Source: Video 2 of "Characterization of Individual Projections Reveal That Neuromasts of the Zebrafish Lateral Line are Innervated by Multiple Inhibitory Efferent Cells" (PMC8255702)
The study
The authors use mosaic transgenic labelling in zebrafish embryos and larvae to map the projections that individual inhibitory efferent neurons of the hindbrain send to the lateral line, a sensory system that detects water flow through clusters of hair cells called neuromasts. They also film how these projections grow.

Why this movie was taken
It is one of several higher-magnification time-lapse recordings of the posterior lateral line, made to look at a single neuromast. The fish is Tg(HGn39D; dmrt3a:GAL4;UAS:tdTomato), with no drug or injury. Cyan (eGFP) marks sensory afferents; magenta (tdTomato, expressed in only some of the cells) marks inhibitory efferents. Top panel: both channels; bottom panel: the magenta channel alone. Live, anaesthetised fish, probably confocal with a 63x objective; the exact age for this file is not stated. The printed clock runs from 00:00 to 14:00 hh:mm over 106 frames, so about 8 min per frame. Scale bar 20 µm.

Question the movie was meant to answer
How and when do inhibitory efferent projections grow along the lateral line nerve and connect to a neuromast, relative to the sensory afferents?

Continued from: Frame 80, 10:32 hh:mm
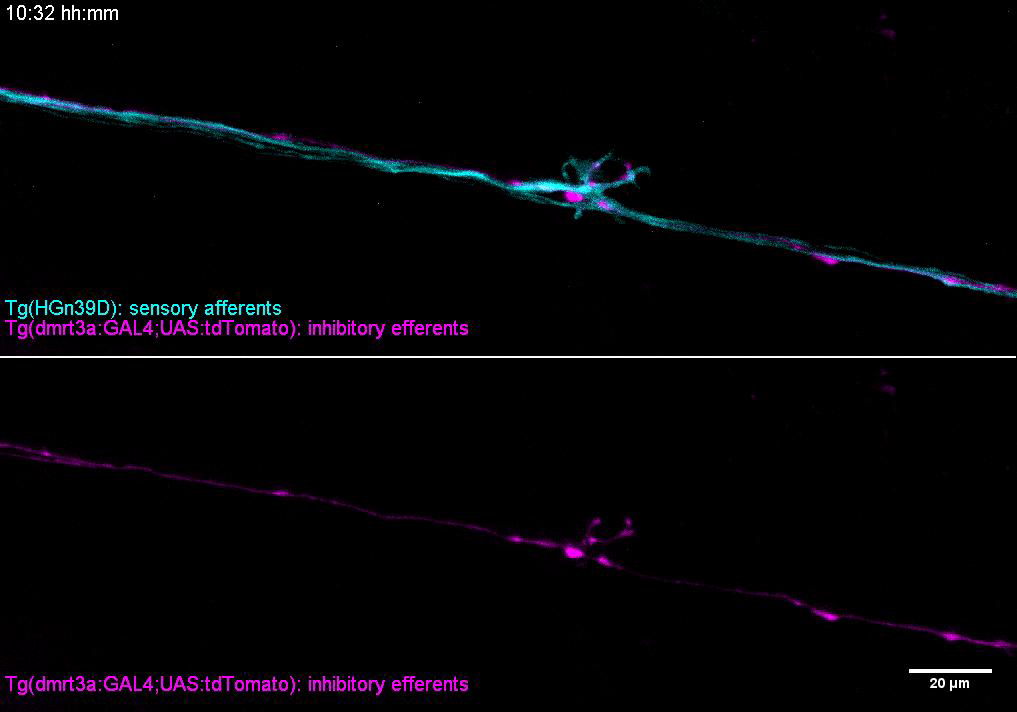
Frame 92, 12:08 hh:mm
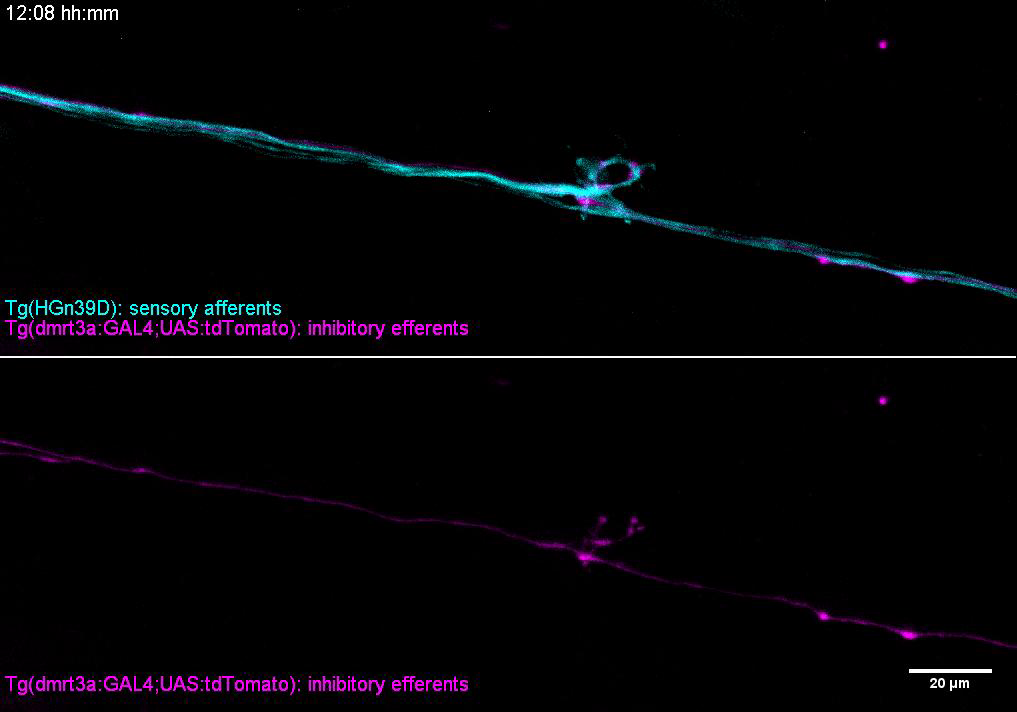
The efferent neuron has shifted from visible extension to remodelling: its leading end is out of view, the shaft stays continuous past the neuromast, and swellings redistribute along it. The nearer distal swelling, still for an hour, slips about 5 µm back toward the hindbrain by 10:48 and then stays there. A small bead appears between it and the farther one, about 18 µm away, becomes the largest by 11:20, and creeps about 5 µm outward over the interval as the farther swelling fades. Material could have reached it from either side. These are therefore not fixed stores: they fill, empty and move within about an hour.

The branch-point swelling also shrinks, although the collateral keeps its two beaded arms about 8 µm apart. Around the same space the afferents complete a ring by about 11:04, and its opening widens from about 5 to 7 µm. The arms hold their place for over two hours, which suggests a maintained terminal that needs little further bulk membrane, but does not prove synapses.

The second proximal strand stays distinct, its thick blunt end lying anywhere from about 10 to 17 µm into view when it can be separated from the bundle. That behaviour fits a follower growth cone that is stalled and probing.

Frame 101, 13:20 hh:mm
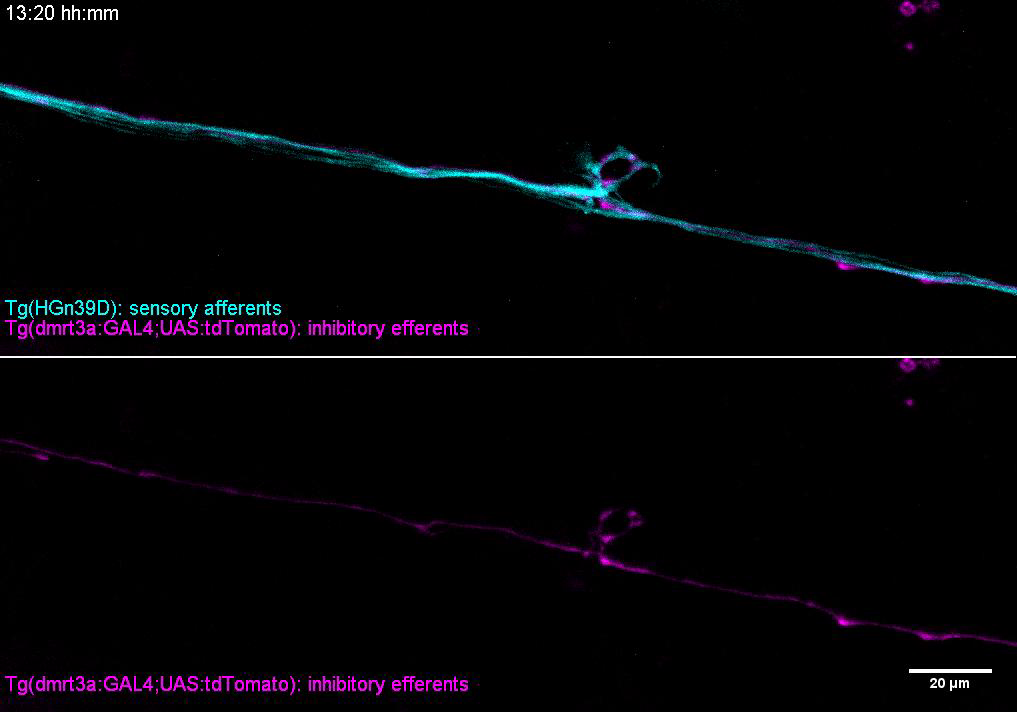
The efferent neuron's shaft swellings are now creeping away from the hindbrain. The two beyond the neuromast hold until about 12:16, then stretch out, the farther first (by 12:32) and the nearer by 12:48. Each settles 4–5 µm further on, while the afferent loop shifts only about 1 µm; the nearer one thereby regains the place it left about two hours earlier. The branch-point swelling also spreads along the distal shaft. Membrane and organelles are probably redistributing forward, though far more slowly than motor-driven transport of single vesicles.

In the collateral, the separate beads become better joined, and by 13:20 the arms curve along the afferent loop to form a partial ring. That suits a terminal settling around unlabelled hair cells, with synapses unproven. The afferents still remodel too: their side branch lengthens into a curled hook.

From about 12:56 a thin process appears beside a bend in the shaft about 43 µm before the neuromast, and by 13:20 a small forked thickening joins it to the axon. It may be a nascent sprout or a locally split shaft; the second proximal strand cannot be traced that far.

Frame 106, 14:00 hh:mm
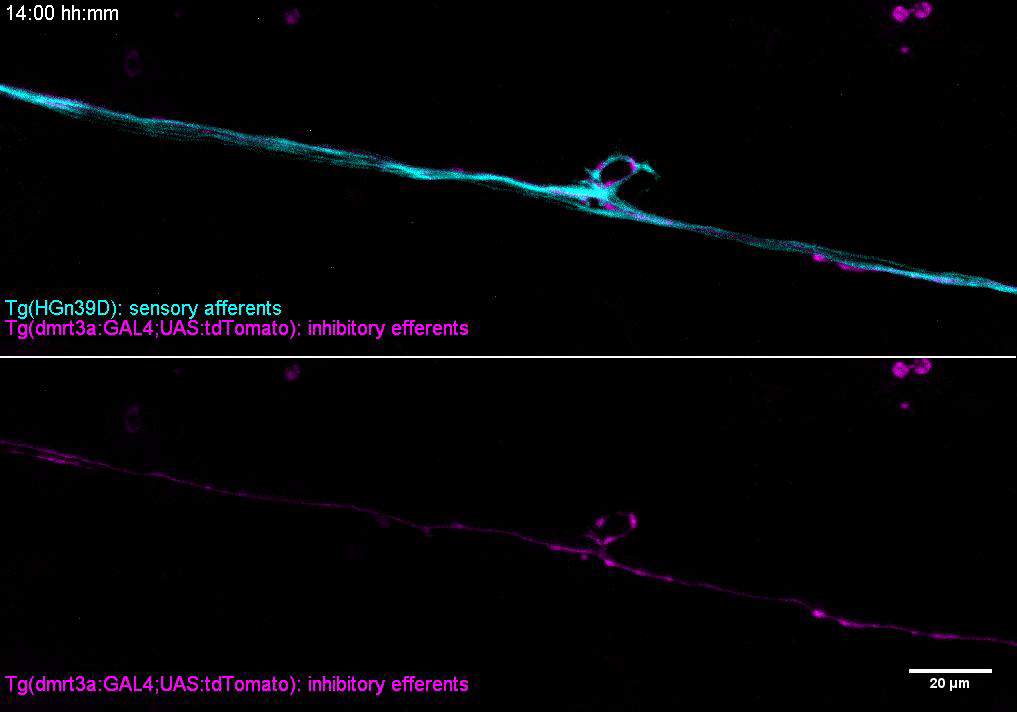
The efferent neuron is still redistributing material within a settled layout: one axon passing the neuromast, with one collateral beside its hair-cell territory. The nearer distal swelling stays put until 13:44. By 13:52 its bulk lies about 5–6 µm back toward the hindbrain, leaving a smaller bead at the old site, while the farther one divides and dims. This is its second step back to the same place, so membrane and organelles probably shuttle both ways between favoured sites on the shaft. The branch-point swelling meanwhile trails beads up to about 15 µm distally.

The collateral keeps its partial ring along the afferent loop, so this terminal has lasted over six hours while its beads rearrange. Afferents were there first throughout, but hair-cell synapses remain unproven.

The afferent hook shortens and thickens at its base, by retraction or focus. The forked thickening before the neuromast shortens to a peg 2–3 µm long but stays attached an hour after it appeared, leaving a small side sprout possible. The second proximal strand is clearer for about 22 µm but makes no sustained gain, consistent with a stalled follower efferent.

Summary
Afferent neurons carry hair-cell signals from the neuromast to the hindbrain. In other work, efferents from the hindbrain damp those hair cells during swimming. At 00:00 the afferents already form a tract and a terminal arbor here, with no labelled efferent present. A tdTomato-positive efferent axon enters along the tract around 01:04. It advances in surges, with clear withdrawals until about 03:28 and only short pauses afterwards, covering about 130 µm in five hours (roughly 26 µm/h). It reaches the arbor's base at 06:16, where its growth cone splays. By 07:20 the main axon is growing past the neuromast, leaving a side tuft behind. The tuft becomes a collateral, beaded by 08:40 and two-armed by 09:36, while the main axon runs out of view around 10:16. Meanwhile the afferent arbor reshapes: one loop closes by about 05:00, and another, which the collateral comes to line, is complete by about 11:04. The layout then holds to 14:00, while beads and swellings redistribute.

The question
Partly answered. The order and route are clear for this one axon: afferents come first (00:00), the efferent follows their tract (01:20–06:16), and it sends a collateral to the neuromast (07:20–14:00) while the main axon continues along the bypassing afferents. Arrival takes about five hours after entry, and a beaded terminal appears about two and a half hours later. A second labelled strand near the hindbrain side, from about 08:08, is probably a slower follower. Developmental timing is not answered, because the fish's age is unstated. Unlabelled efferents could have arrived earlier, because labelling is mosaic. "Connect" remains unproven: overlap with afferent endings shows proximity, not hair-cell synapses. Nor does tracking the afferents prove that they guide the axon.

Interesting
First, the collateral probably arises from membrane the growth cone leaves behind when it splays (06:16–07:20). Two other recordings from the study also show a tuft or bead left at the neuromast as the growth cone passes, but in one of them a process enters the neuromast only several hours later, and collaterals are reported to appear hours after passage (PMC13061224). The site may therefore be marked in one pass and built later. Confidence is moderate. Ablating the neuromast before arrival, with faster imaging of actin and microtubule reporters, would test whether it triggers the branch.

Second, shaft swellings fill, empty and move both ways within about an hour (10:32–14:00), and one steps about 5 µm back and forth between the same two places. They may be mobile membrane and organelle stores. Their transience is well supported, their contents unknown. Mitochondrial, vesicle and synaptic reporters would separate stores from varicosities.

Third, the afferent arbor is not a fixed target. Its first opening tightens from about 6.5 to 3.5 µm by 04:08 and closes, and a second, 7–8 µm across by the end, forms several micrometres further along, with efferent beads on its rim. Afferents and efferent may be settling together around a new or displaced hair cell. Confidence is low to moderate, because slow focus change or rotation could contribute. A hair-cell reporter imaged with both fibre types would decide.

